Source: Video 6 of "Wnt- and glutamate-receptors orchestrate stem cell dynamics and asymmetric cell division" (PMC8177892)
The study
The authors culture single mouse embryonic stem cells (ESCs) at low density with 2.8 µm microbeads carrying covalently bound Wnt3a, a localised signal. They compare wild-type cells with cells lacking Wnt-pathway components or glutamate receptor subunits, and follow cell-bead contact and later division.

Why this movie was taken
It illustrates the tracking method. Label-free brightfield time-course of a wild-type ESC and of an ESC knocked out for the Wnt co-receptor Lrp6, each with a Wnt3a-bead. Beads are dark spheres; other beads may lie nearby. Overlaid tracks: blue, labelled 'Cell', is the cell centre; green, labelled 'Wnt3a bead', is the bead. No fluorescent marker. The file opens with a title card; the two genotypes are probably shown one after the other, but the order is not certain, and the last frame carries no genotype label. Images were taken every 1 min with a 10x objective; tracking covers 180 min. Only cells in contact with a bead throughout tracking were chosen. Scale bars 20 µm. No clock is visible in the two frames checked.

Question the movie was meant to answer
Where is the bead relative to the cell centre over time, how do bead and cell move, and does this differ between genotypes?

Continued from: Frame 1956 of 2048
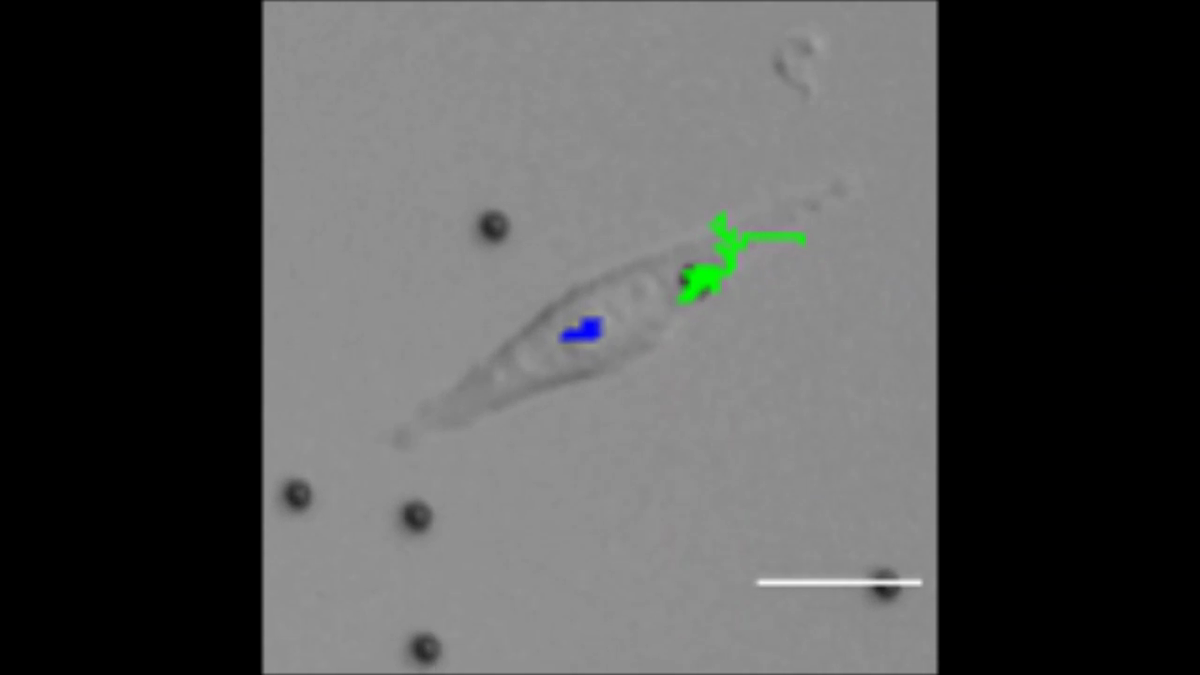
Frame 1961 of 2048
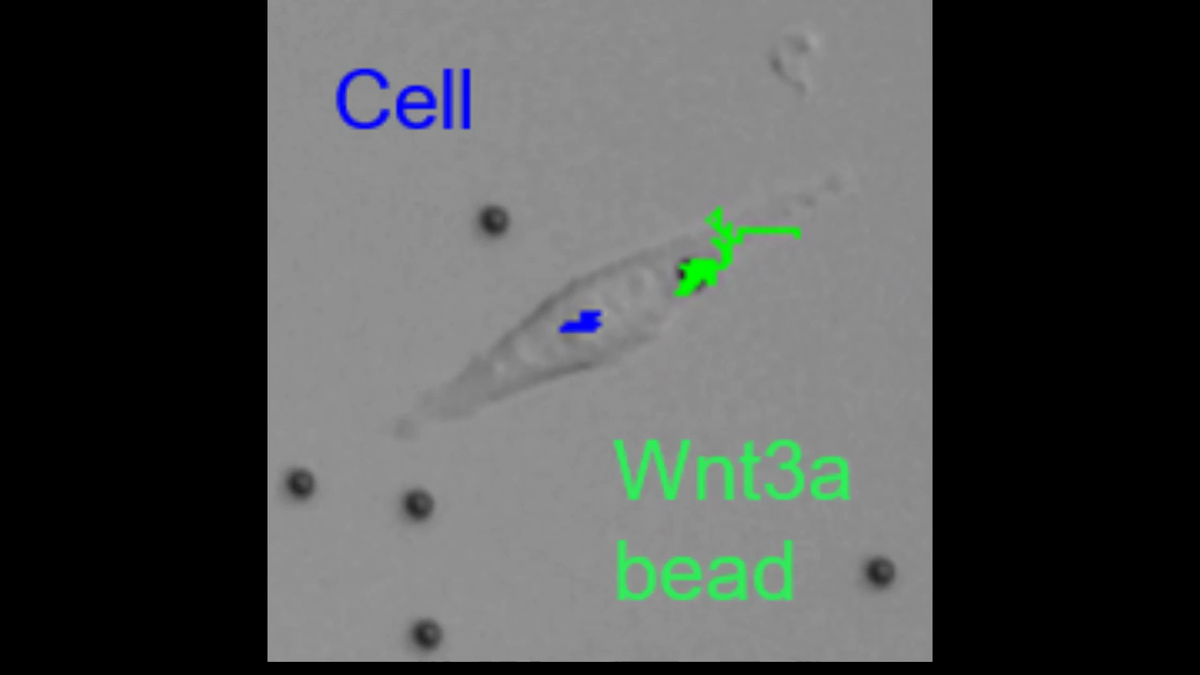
The Lrp6-knockout ESC ends its sequence with the Wnt3a bead still at the base of the far arm, about 14–15 µm from the cell centre. Body, tail and beaded arm keep their shapes while everything in view shifts together, so this is the final time point held still. Whether the thin arm was withdrawing stays unresolved.

The end points make the contrast less stark than the bead's final position suggests. This bead came in about 11–12 µm from its 26 µm start, against roughly 14–15 µm for the wild-type bead. Much of the difference in final distance could therefore reflect the knockout's longer shape and more distant start. Both beads also began to move within the first few minutes, the wild-type one somewhat faster. What differs more is what followed: the wild-type bead continued to within 1–3 µm of its cell centre in the same opening quarter-hour, whereas this one halted on the arm after about 10 µm and then only crept and slipped. That would fit weaker coupling to actin flow, but one cell per genotype cannot assign it to Lrp6.

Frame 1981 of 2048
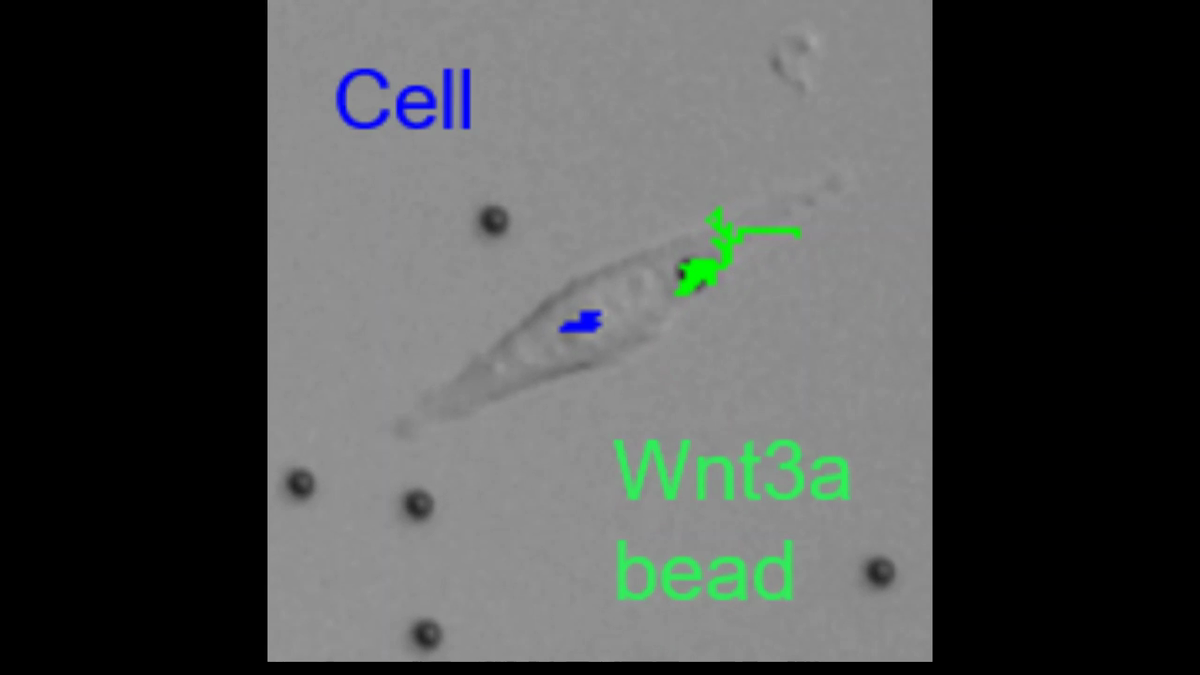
The Lrp6-knockout ESC shows no further change: body, tail, beaded far arm and Wnt3a bead keep exactly the same arrangement, which supports the earlier reading that this is the final time point held still. It is not evidence that the cell has anchored its bead.

The completed paths still summarise its behaviour. The bead made one straight inward run over about 10 min, then moves back and forth across the arm, and finally a tight cluster of positions at the arm's base, while the cell centre stayed within about 5 µm. The contact was therefore kept, but inward transport faded, whether through weak coupling to actin flow or a local barrier.

No division occurred in view. In other work, a localised Wnt3a source orients the mitotic spindle of ESCs [PMC12660846], so where a bead sits before mitosis may matter. This bead lies toward one end of the cell's long axis, but its effect on division cannot be judged here.

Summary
A single ESC with protrusions directed toward a localised Wnt3a source can pull it along its surface and keep moving it while its own centre stays nearly still. No clock is shown; if each sequence spans 180 min, about 3.8 movie frames equal one minute.

The wild-type ESC began with its bead about 20 µm from the cell centre (frame 241). The bead reached the body edge in about 4 min and lay within 1–3 µm of the centre by about 12–15 min (frames 333–389), while processes on that side stayed out, so rearward actin flow or a finer link probably carried it. The bead then moved out to 6 µm (581), in to about 2 µm (831) and out again to 5–6 µm (1021), while one margin kept ruffling.

The Lrp6-knockout ESC, a long spindle, began with its bead about 26 µm away (1281). The bead ran about 10 µm inward in roughly 10 min, stalled at 19–23 µm (1531), then resumed intermittently and ended at 14–15 µm, at the arm's base (1961–1981). Neither cell lost its bead or divided.

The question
The movie answers this partly. It clearly shows bead position and movement for these two cells. Both beads moved much more than the cell centres, which each stayed within about 5 µm, so crawling does not explain the approach. Both beads started inward within minutes. The wild-type bead continued to the cell centre and then wandered over the body (241, 581, 831, 1021); the knockout bead stopped on the arm, slipped and stayed farther out (1281, 1531, 1781, 1981). Net approach was about 14–15 against 11–12 µm, and the knockout began farther away with a longer shape. One cell per genotype cannot establish an Lrp6 effect, and brightfield shows no signalling. The contrast is in the direction expected from earlier work, where losing Lrp6, but not Lrp5, reduced Wnt3a-bead recruitment by ESCs [PMC7132109].

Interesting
1. The knockout's far arm grew about 8 µm past the bead without carrying it (frames 1781–1956). Tip outgrowth may be uncoupled from the contact, through weak receptor linkage or a barrier at the arm's base. The movement is clear; the cause is a guess. Imaging F-actin flow with the bead, restoring Lrp6, and comparing inactivated-Wnt3a beads would test it.

2. The wild-type ESC ended with a smooth, tapered end pointing to where the bead had been and a ruffled margin on the opposite side, with the bead at the border between smooth flank and ruffles (frames 831–1021). Retrieval might leave a lasting polarity, or the cell may have been polarised beforehand. Confidence is low with one cell, and the bead itself crossed briefly to the ruffled side. Placing beads at chosen sites with optical tweezers and mapping Rac activity would separate these.

3. The wild-type bead made two inward and two outward excursions over the cell body, between about 1–2 and 6 µm from the centre (frames 377–1006). It may be riding shifting cortical flow or have been engulfed. The reversals are well supported; the compartment is unknown. Antibody access to the bead before permeabilisation, with a membrane dye, would show which.

